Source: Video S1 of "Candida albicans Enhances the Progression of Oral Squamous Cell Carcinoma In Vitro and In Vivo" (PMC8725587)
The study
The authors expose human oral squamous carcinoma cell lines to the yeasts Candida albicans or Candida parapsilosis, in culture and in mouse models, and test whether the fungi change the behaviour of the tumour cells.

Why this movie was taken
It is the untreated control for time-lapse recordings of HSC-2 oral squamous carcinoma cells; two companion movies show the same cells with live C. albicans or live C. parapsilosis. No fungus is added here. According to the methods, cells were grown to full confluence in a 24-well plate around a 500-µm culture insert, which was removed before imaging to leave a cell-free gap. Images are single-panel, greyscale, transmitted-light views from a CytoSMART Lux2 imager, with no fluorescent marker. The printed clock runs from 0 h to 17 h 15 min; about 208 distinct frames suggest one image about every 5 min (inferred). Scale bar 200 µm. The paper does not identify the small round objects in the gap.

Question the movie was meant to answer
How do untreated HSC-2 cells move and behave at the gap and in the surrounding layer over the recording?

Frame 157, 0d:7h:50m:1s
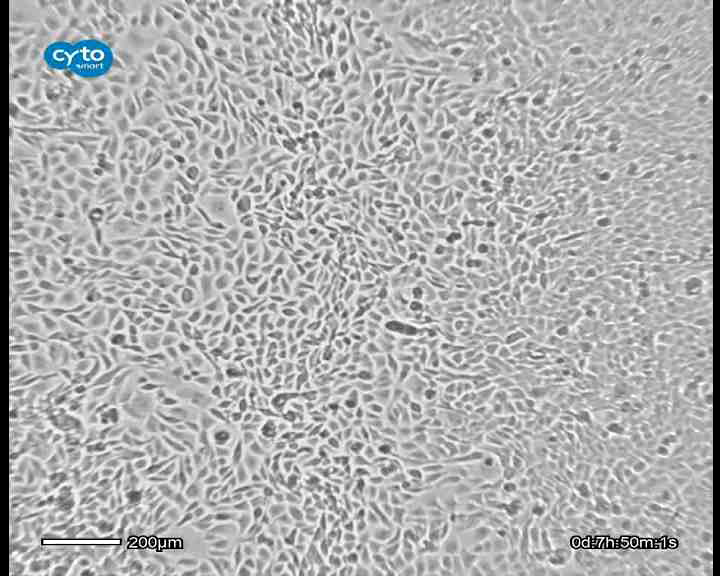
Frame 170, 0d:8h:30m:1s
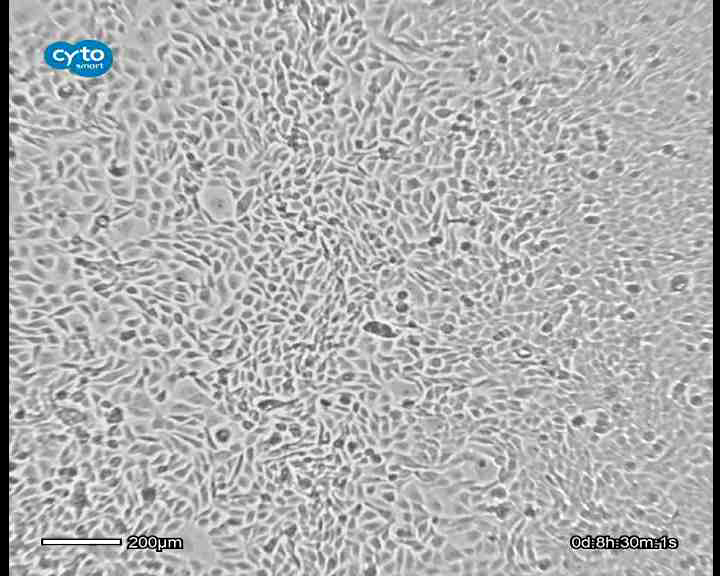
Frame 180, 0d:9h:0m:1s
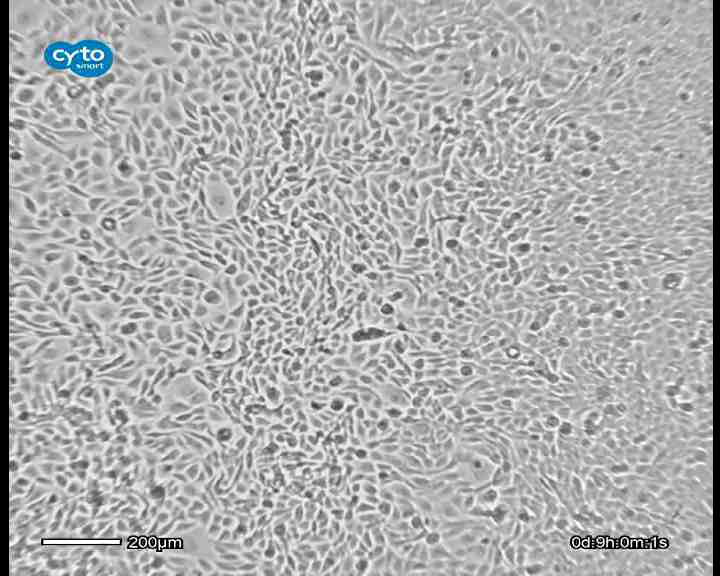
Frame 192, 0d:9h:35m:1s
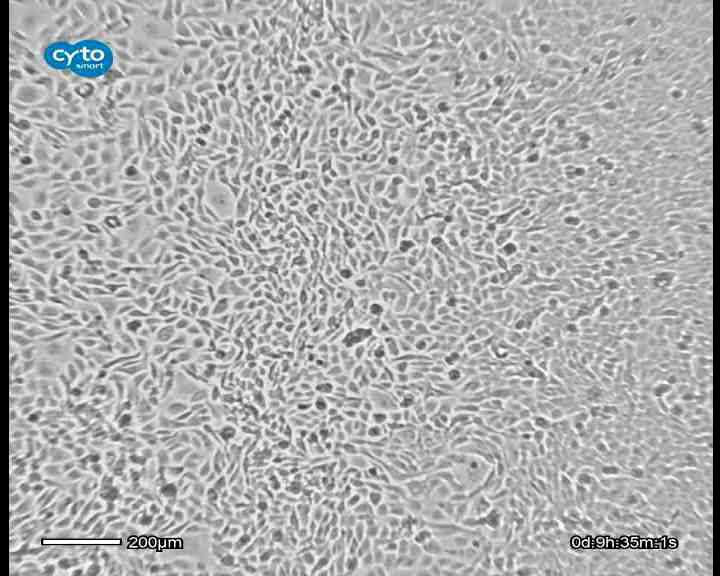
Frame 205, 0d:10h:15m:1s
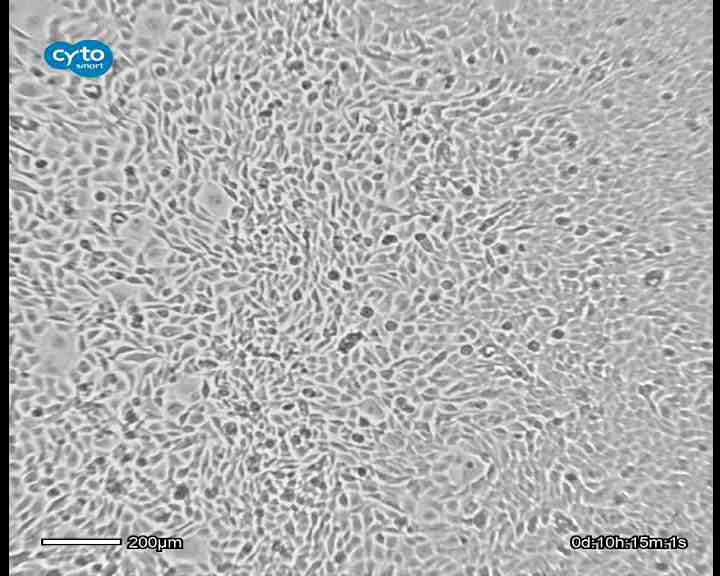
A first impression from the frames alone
Flow reversal spreads through one of two identical carcinoma sheets hours after they meet. Frames: after closure both sheets converge. Cells of the slower sheet beside the seam then turn outward, followed by cells progressively farther back, until nearly the whole layer drifts one way by about 14.5 h. A persistent dark round cell in that sheet is a useful tracer: by rough contact-sheet measurement it travels about 200 µm inward until about 10.8 h, then about 90 µm outward, then stops near 14.3 h. Established knowledge: colliding epithelial sheets can displace one another according to density. Inference: the delay, outward spread and eventual stop could be a travelling pressure front, but also recoil of a sheet stretched during closure. The background does not explain this. It also shows that a 'closed' untreated control keeps large-scale directed motion for about 10 h, which affects comparison with the yeast movies.

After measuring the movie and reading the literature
Reversal front crosses a healed cancer-cell sheet
In one untreated recording, after two sheets of the same oral cancer cells close a gap and touch, the slower left sheet is turned around by a front that starts at the seam and travels back through it at about 0.1 mm per hour for seven hours, while the right sheet never turns.

What cannot be settled comes first: there is one control movie, no force or polarity measurement, and a simple test of flow down the cell-density gradient came out with the wrong sign for several hours. The cause is therefore inference. The motion itself is clear.

When an artificial gap between two cell sheets closes, the assay is usually considered over. In this untreated HSC-2 control the layer keeps moving for about ten more hours in an organised way. After removing duplicates (208 images, 5 min apart) I measured flow by image correlation, checked on artificial shifts.

Both sheets converge until about 6 h, the right one about twice as fast at the edge. After contact the right sheet goes on moving left. The left sheet turns round, first beside the seam and last at the picture edge. The turning line runs from 825 µm at 6.2 h to 96 µm at 13.1 h, about 112 µm/h (bootstrap 98-123), in 4 of 4 height bands, though band speeds range from 89 to 177. Peak acceleration and peak outward speed travel too. Tracking features independently, 44 of 60 in the left half went right then left, against 0 of 57 in the right half, and turn time follows position. Drift cannot produce opposed flows in one image. The first reader's account holds, except that the far left has not stopped by 17 h.

The seam is carried only to about 565 µm, so the front outruns it. I favour push by the stronger sheet plus release of stretch (55%). Recoil alone (20%) and a relay of cell turning (17%) are not excluded. The apparent compression near the seam is only suggestive, because predicted positions err by a median 26 µm. The density story is weak: spacing suggests the right sheet is about 15% denser, counts suggest otherwise.

The reversal does not repeat: in the C. parapsilosis movie a leftward front of about 116 µm/h crosses a sparser left sheet after contact, but only 2 of 21 tracked features reversed; in the C. albicans movie no confluent seam or front appears.

The paper counts detached cells from these movies; passages read, Figs 1-2 and Fig S1 do not show post-closure flow. Displacement, reversal and eventual stop after collision of identical sheets is published for MDCK (PMC9276766), and backward velocity waves are known (PMC5990758). What remains new is a carcinoma case with a measured one-sided front speed: a new case of a known kind.

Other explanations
(1) Recoil of the stretched left sheet without push: about 20%. For: stretch and return in the rear; reversal absent in S3, whose left sheet was barely drawn inward. Against: right sheet keeps advancing left; near-seam compression (weak evidence). Not excluded. 
(2) Relay of cell polarity (contact turns cells, each turns the next): about 17%. For: front does not slow (distance ~ time^1.27, a check, origin-dependent), cells move up the counted density gradient. Against: no polarity marker; not seen as reversal in S3. Not excluded. 
(3) Waning inward drive plus a general leftward bias sweeping a zero line: about 7%. Against: acceleration and speed peaks travel. 
(4) Stage drift, focus or compression artefact: about 1%. Against: opposite flows in one frame, static specks, tracked features.

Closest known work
PMC9276766 (opened, passages read; its figures not viewable) is nearest. Same: genetically identical MDCK sheets collide; denser or wider displaces the other for 15-20 h, then stops; PIV kymographs show convergent flow reversing after collision and flow towards the less dense tissue. Differs: MDCK, finite islands with free outer edges about 1 mm away; matched controls reverse on both sides. Left as new here: a carcinoma line in a gap assay and a measured speed for a one-sided reversal front (no such speed in the passages read; its Fig 2e might show one). 
PMC5990758 (opened, passages): velocity waves travel back from a free front and it cites backward waves in colliding monolayers. Differs: free edge, about 10 µm/min. 
PMC7757824 (opened, passages): model and summary of Ras v normal sheets pushing one another back and deformation waves at ephrin boundaries; unlike cells. 
PMC13404738 (opened, passages, a check, preprint): growth-driven closure of a circular gap, front contracts near closure; no reversal in passages read. 
PMC4109844, PMC7235313: abstracts only, backward motility waves from a free edge.

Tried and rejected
Rejected: stage drift (opposed flows, static specks); zero line in a fixed gradient (acceleration ridge travels); front = moving seam (seam to about 565 µm, front to 96 µm). Failed for the preferred reading: local density-gradient law (wrong sign); firm density mismatch in the control (two measures disagree); near-seam compression as proof of push (line error too large); repeat of the reversal in S3 (2 of 21). Diffusive slowing not seen (exponent 1.27, origin-dependent). Cannot be run: traction or stress, mirrored or matched density, replicate control, drift after closure. First PIV call timed out silently and was rerun.

